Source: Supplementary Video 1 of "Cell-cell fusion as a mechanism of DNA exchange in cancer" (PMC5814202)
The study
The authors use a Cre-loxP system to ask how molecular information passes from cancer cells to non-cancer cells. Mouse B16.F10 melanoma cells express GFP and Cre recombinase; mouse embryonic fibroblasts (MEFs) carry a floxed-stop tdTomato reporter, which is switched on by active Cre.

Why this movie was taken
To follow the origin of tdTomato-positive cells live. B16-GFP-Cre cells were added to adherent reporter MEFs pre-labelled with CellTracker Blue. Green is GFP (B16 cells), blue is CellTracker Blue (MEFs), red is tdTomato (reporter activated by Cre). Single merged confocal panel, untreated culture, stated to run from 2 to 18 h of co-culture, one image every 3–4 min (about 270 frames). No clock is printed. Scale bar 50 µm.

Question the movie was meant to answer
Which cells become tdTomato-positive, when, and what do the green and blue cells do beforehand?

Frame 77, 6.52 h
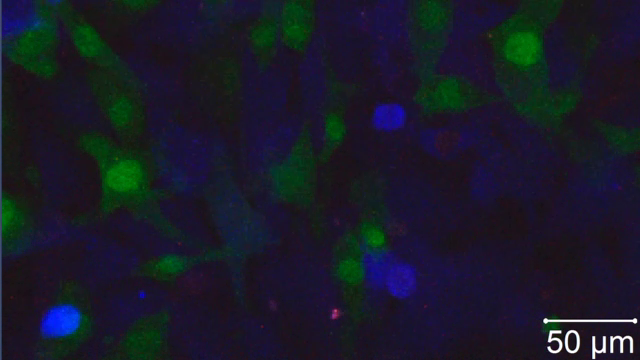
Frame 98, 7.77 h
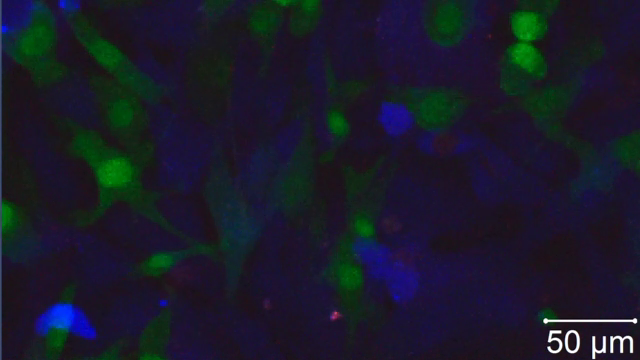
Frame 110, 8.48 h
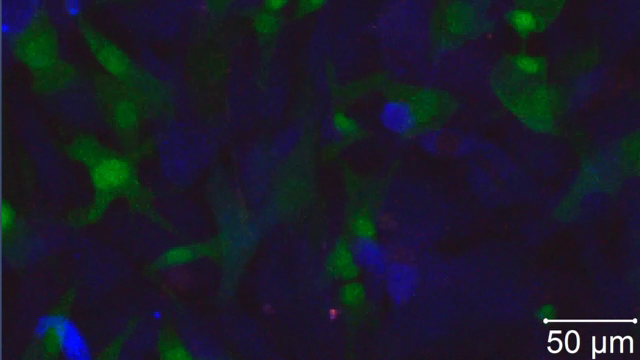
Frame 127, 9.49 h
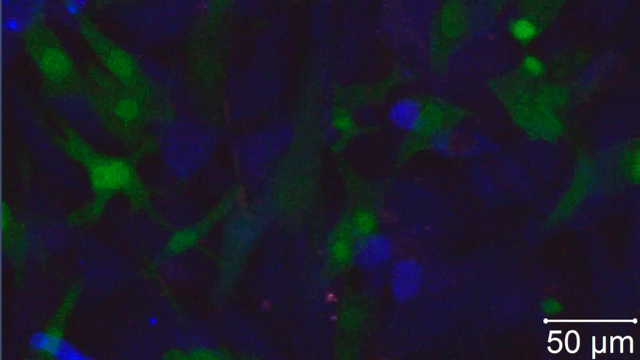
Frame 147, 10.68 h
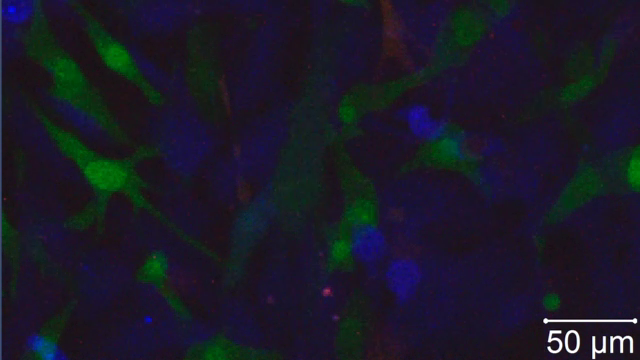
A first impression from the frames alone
Abrupt GFP transfer into a MEF, followed about 6.5 h later by tdTomato in the same cell. Seen: the donor loses about a third of its GFP at 6.40-6.52 h as the MEF and its processes fill diffusely. GFP nears balance by about 7 h. tdTomato rises from about 13 h and keeps building to 18 h. Known: soluble GFP diffuses fast, whereas Cre must enter the nucleus and excise the stop before the reporter can be made. Inference: a lasting opening delivered Cre. This is the only tdTomato-positive cell here with a visible history, so it gives a direct order and lag for fusion-mediated recombination. The pore is not resolved, and one cell cannot say which step sets the lag.

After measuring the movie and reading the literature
Fused cells share GFP hours before red
In two filmed cell pairs, a melanoma cell abruptly shared its green protein with a fibroblast within minutes, and the joined cell showed the Cre-dependent red reporter roughly five to seven hours later; the paper already describes the sequence but not the delay.

What cannot be tested comes first: no movie labels membrane, nucleus or Cre, and none is a no-Cre control. Passage of Cre through the opening is therefore inferred.

The event itself is real. A bright melanoma cell and a dim blue fibroblast lie side by side with steady green signals until frame 74. Within one frame interval the fibroblast begins to fill, out to its tips, while the melanoma cell keeps its place and dims. The donor loses 33% of its integrated green between frames 75 and 77 and 53% by frame 86; the fibroblast gains a similar amount. Their sum changes by about 8%, and green per pixel equalises at about 6.85 h. The exchange takes about 5-8 min, near the sampling limit. Neighbouring green cells show no such step. A blind scan peaks at these frames, with 22 of 32 blocks inside the fibroblast, though movement elsewhere reaches 21 blocks. Sliding, focus change and codec effects do not explain this.

The two bodies stay joined and become one cell with a blue-rich and a green-rich nuclear region. Red needed care, because this rendering lowers red where green is strong. After correction it is flat until about 12.4 h, detectable near 12.7-13 h, then climbs to the end. The lag is 6.3-6.8 h at the lowest threshold and 7.0-7.2 h at twice that, but extrapolating back gives 4.2-5.9 h. The reader's 6.5 h is a time to detection.

The sequence was seen in 2 of 2 pairs whose transfer was filmed. In Video 2 a donor loses most of its green between frames 5 and 6 and red becomes detectable 4.7-5.1 h later. There the donor body disappears more than two hours before red, so complete merging does not by itself set the delay. In the three other movies the red-turning cell is already green at the start. Whether the lag truly differs between the two pairs is open: thresholds say yes, one extrapolation says no.

Fusion is by far the best explanation. Nuclear entry, excision, transcription, translation, maturation and threshold all add to the lag.

The source paper already says this: GFP gain in under 20 minutes with loss from the B16 cell, joined cytosols, hours of connection, one cell by 12:50 and tdTomato 'by 18:00'. Fig 3C outlines these very cells. It gives no trace or lag in the passages read. Related live studies use dyes or two colours. The finding is correct but is the paper's own result; what remains is a rough two-cell delay.

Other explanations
1. Donor sliding over an unchanged MEF: rejected; the donor stays put while the MEF fills its whole outline including tips. Under 1%.
2. Gain, focus, codec or frame artefact: rejected; opposite changes in two adjacent cells, neighbours steady. Under 1%.
3. Transient bridge without full fusion: fits the first hours, but the bodies later merge. About 4% as a final account.
4. Vesicle or other Cre uptake with coincidental GFP transfer: about 1%; not testable here, as Cre is unlabelled.
5. Red rise from loss of green (display crosstalk): rejected; hybrid green rises from about 35 to 40 while red rises.
6. Lag set by complete body merging: in Video 1 merging is near red detection, in Video 2 it precedes it by more than 2 h; not required, but two cells cannot exclude a contribution.

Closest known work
PMC5814202 (opened, the source; nearest): same cells, sequence and explanation; left as new only the measured exchange time and the time to detectable red in two pairs.
PMC4926360 (opened): spontaneous melanoma fusion with fibroblasts and monocytes, live imaging of a melanoma-monocyte fusion with dyes every 60 min; no Cre reporter, too slow for transfer kinetics.
PMC10931070 (opened): real-time tracking of prostate cancer-stromal fusion with RFP/GFP, double-coloured cells as early as 12 h; no Cre lag in the passages read.
PMC5894245 (find-search returned no match, opening only): Cre-loxP assay of breast epithelial-cancer cell fusion; timing not checked.
PMC8198754, PMC6412741 (openings only): two-colour MSC-breast cancer hybrids.

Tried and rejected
Raw red intensity as onset measure: display red is suppressed by green, so a residual model with control pixels was used, with three polynomial degrees, two baselines and four thresholds; the lag moved with threshold and extrapolation. An apparent blue gain in the donor was not counted as CellTracker exchange, because blue and red rise wherever green falls. Sum conservation in Video 2: sum falls 43% within the boxes, unusable. Lag from Videos 3-5: fusion predates frame 1. The reader's 'only tdTomato-positive cell here with a visible history' holds at most for this movie, since Video 2 has another. My earlier single lag of 6.3-6.6 h was too narrow.

